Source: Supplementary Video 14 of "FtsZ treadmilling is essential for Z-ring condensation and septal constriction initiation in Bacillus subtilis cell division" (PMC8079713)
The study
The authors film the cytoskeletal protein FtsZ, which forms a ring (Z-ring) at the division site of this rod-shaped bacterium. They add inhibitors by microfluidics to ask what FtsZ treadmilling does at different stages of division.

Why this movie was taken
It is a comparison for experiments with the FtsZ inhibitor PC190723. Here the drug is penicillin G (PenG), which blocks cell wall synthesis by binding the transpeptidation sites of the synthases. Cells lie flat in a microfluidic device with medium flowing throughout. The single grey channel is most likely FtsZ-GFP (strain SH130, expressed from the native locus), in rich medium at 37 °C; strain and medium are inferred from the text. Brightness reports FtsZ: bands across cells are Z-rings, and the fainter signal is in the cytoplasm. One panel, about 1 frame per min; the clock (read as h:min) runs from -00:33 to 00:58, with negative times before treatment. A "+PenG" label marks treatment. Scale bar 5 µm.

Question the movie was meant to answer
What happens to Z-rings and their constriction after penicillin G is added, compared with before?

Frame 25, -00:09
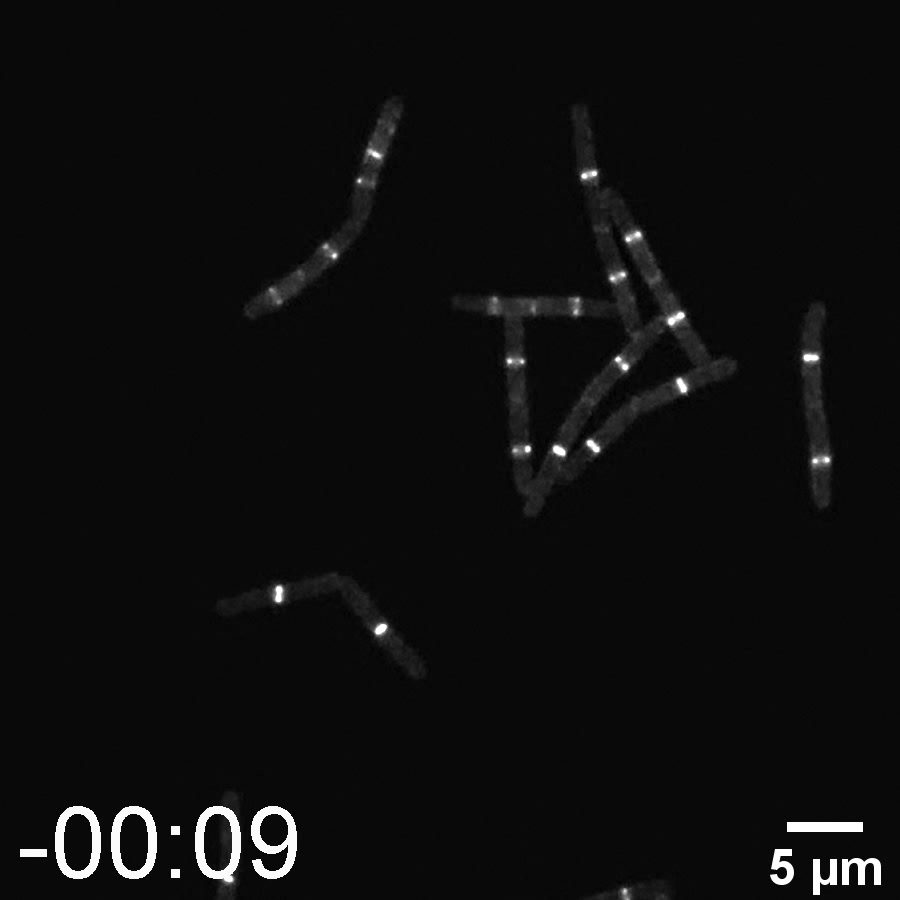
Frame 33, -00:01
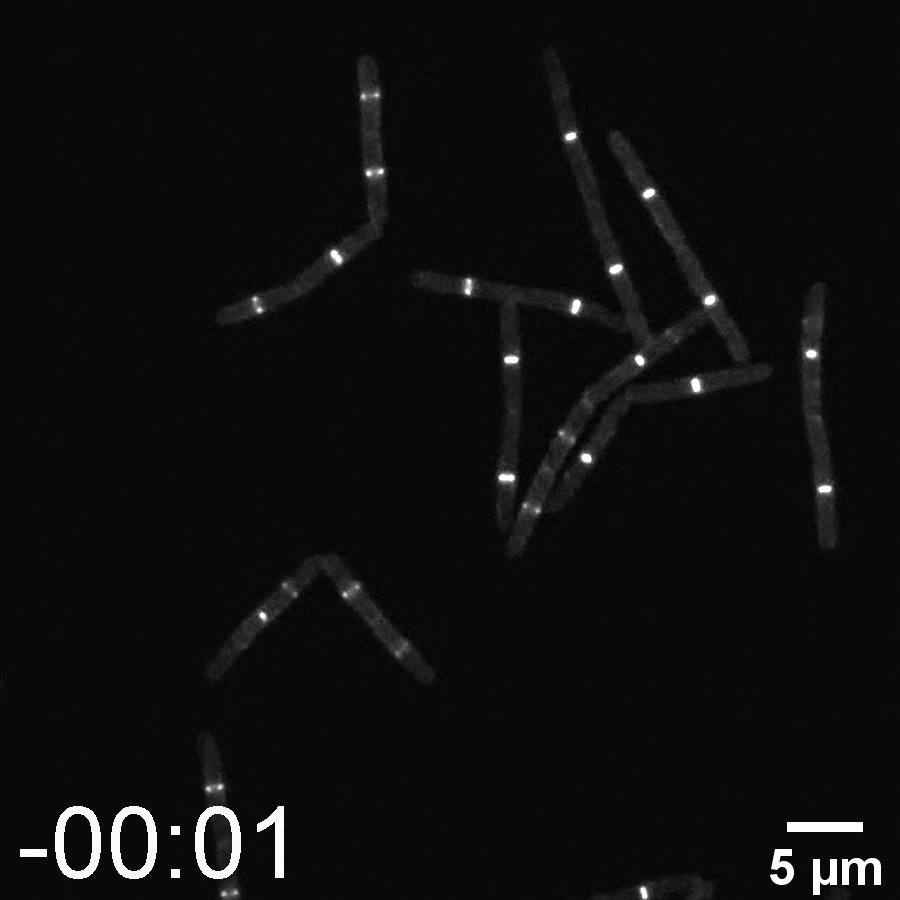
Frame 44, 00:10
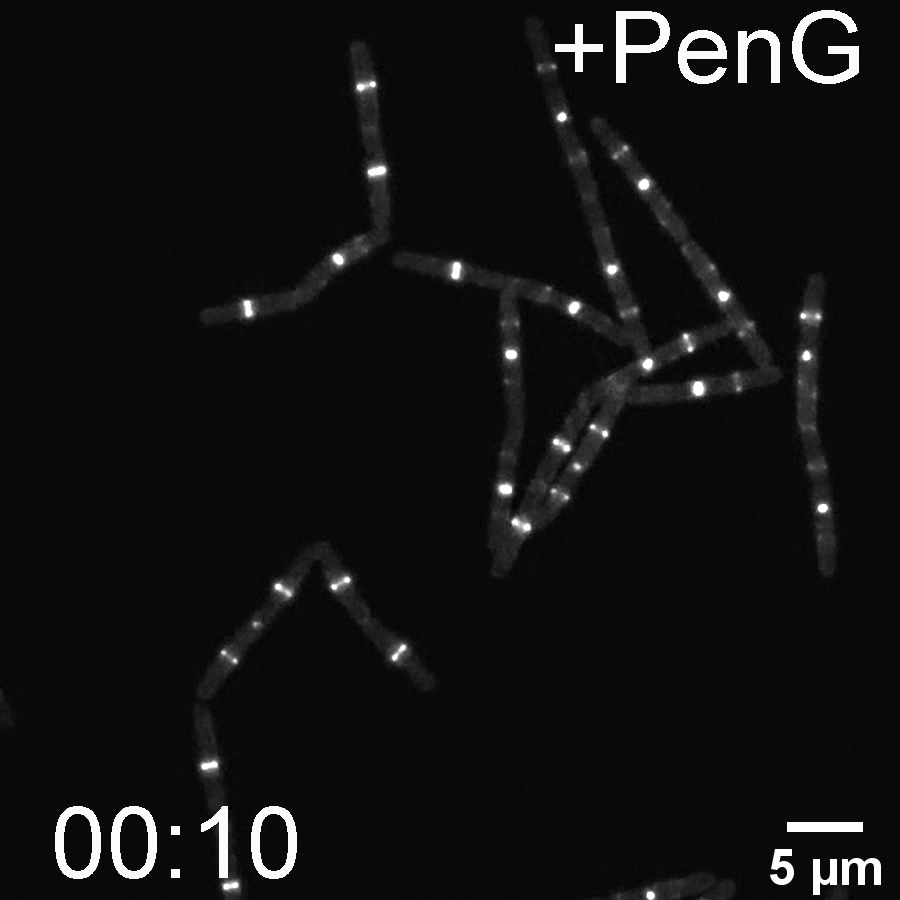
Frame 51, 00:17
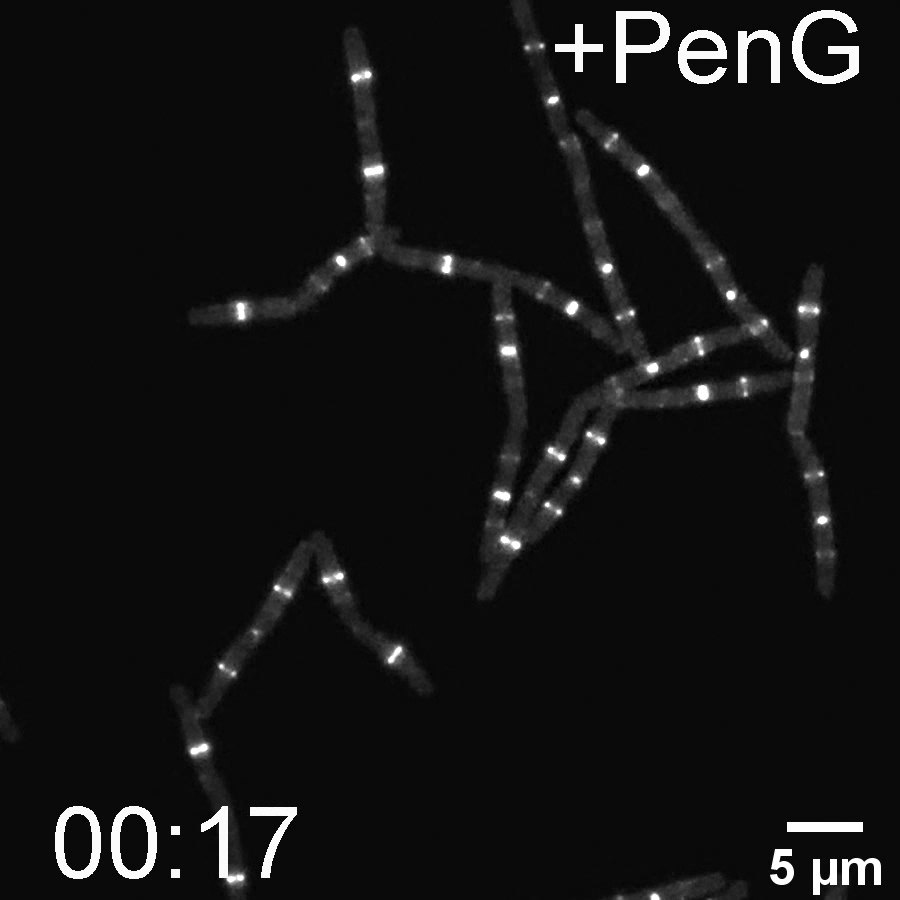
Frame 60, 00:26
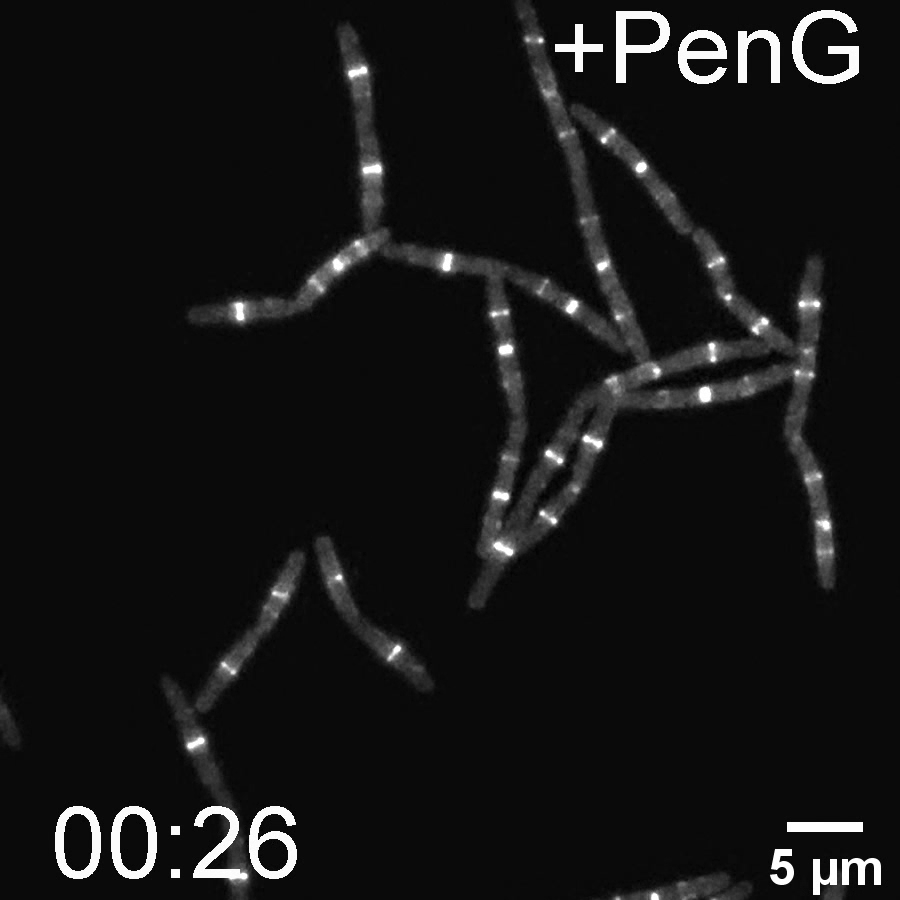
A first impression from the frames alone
New FtsZ bands appear beside rings that have not closed, nearly together across cells soon after penicillin. Seen: before treatment, a new band appeared only when the old ring was compact and fading. From about 00:03 to 00:13, several cells gain a second band while the first ring is still large and bright. In the lower central cell the first ring does not look close to closing. Inference: the timer for the next ring runs independently of septal closure. Alternatively, slowed elongation with continued FtsZ synthesis may raise FtsZ concentration enough to assemble an extra ring early. Shared cell-cycle timing in related cells could also explain the near-synchrony.

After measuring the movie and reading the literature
New division bands form before frozen ones release
Normally a new division band appears just as the older one nearby is about to close and fade, but in the first minutes of penicillin new bands of the wall enzyme PBP2B still appeared on time beside older bands that stayed stuck (7 of 7 events in one movie).

What cannot be tested comes first. FtsZ is not in this movie, and there is no mock switch. The authors' legend names mNeonGreen-PBP2B, the septal transpeptidase that penicillin G targets, and the profile between bands matches the other ME7 movie better than FtsZ-GFP. Claims about FtsZ concentration or Z-ring assembly therefore have no direct support here.

The reader's main observation holds in narrowed form. In untreated cells, birth of a new band and loss of the older neighbour are a handover. The older band is bright and compact when the new one appears, then falls below half brightness within 8 min in 8 of 8 events (births at -15 to -3 min), and in 7 of 8 in Video 21 before its drug. For births from 0 to +8 min after penicillin the count is 0 of 7, with median brightness still 0.94 at 20 min. Counting each older band once leaves about five against five. A cruder survival count did not separate before from after (2 of 3 v 8 of 9).

Two parts do not hold. The older band is not larger than usual at that moment: 0.79 against 0.72 µm. Its age, 26 against 25 min, and its spacing also show no detected change, though n is 7 and 13. And the near-synchrony was not set off by the drug. Eight strong births fall in the four minutes before treatment and nine at 0 to +8 min, with no rise per cell length.

The simplest account is that the next site gets PBP2B on schedule while the older septum is held open, as the paper reports for constriction. What is seen is that PBP2B arrival does not wait for release of the older band. What is not shown is a timer independent of closure. The septa had been blocked for at most about 8 min and were at the usual width, and Z-rings may already have stood at these sites. Fig. 2 shows that FtsZ goes on treadmilling under penicillin in vertical cells.

New bands after drug are weaker, peaking at 33-50 against 63-87 before. Enzyme trapped in old bands, slower growth or drug action on new rings would each do this. Strong births cease after +8 min, but weaker ones continue depending on threshold.

Nearest in kind is PMC7078482, where B. subtilis lacking MinD keeps old Z-rings while new ones form; PMC10994842 covers PBP2B motion under penicillin. The leftover is a timing detail from 7 events in one movie. A two-colour FtsZ and PBP2B movie with a mock switch would decide it.

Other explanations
(1) Elongation slows, FtsZ concentration rises, and extra rings form early: about 5%. For: elongation did slow. Against: FtsZ is not imaged; births are not detectably early (age 26 v 25 min) and there is no burst.
(2) A next-ring timer fully independent of septal closure: about 25%, a stronger form of the best explanation. For: 7 of 7 new bands came on time without release of the old one. Against: the older septa had been blocked for at most about 8 min and were at the usual width, so sites could have been committed beforehand; strong new bands then stop, though this is threshold-dependent.
(3) Shared cell-cycle timing in related cells explains the near-synchrony: about 75%. For: cluster begins at -4 min, and sister bands flank the same older band. No lineage test was run.
(4) Artefact: about 5% for early bands. Background is steady at 9-10 grey levels. Saturation could hide some dimming of older bands, but not the total loss seen before drug. Likely for many late faint detections.

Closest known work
Nearest opened, passages only:
PMC8079713 (source): same movie, constriction stops under PenG. Left over: new PBP2B bands beside stalled ones.
PMC10994842: PenG abolishes processive PBP2B motion at B. subtilis septa. Same drug and protein; the passages say nothing on recruitment to new sites.
PMC7078482: B. subtilis Z-rings appear once per division time; polar ring loss coincides with midcell ring build-up, and without MinD old rings persist while new ones still form. Very close in kind: new rings without release of the old. Differs: FtsZ, a mutant, after septation, no penicillin.
PMC7921118: under ADEP, septa that already hold PBP2B finish while early FtsZ rings disintegrate; different block.
PMC6813450: cell-cycle timing by adder; no block.
PMC13396833: YneA blocks septal synthesis through FtsW; passages found did not cover new sites.
Not opened: PMC5656894 (abstract: catalytically inactive PBP2B still supports division and assembly), which makes recruitment without catalysis expected.
From memory, not found: E. coli work on FtsI inactivation and later FtsZ rings. A lead only.
Left as new: the timing, in 7 events of one movie.

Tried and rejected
- My first draft said untreated older bands last a further 8-22 min. That was track length on faint remnants; measured brightness falls below half within 8 min, so the draft claim is withdrawn.
- My first draft also said all older bands stay to the end. Tracks do, but brightness against a rising cell signal is weak by +40 min or later; claim limited to +20 min.
- Loose blob detector: no clear rise in band density.
- Looser list gave 20 births at +14 to +24 beside full-width bands; montages show mostly membrane brightening.
- Ten-minute width change: inconsistent signs, not used. It does not by itself show arrest.
- Video 21 after treatment is not a mock control; PC19 blocks new rings.

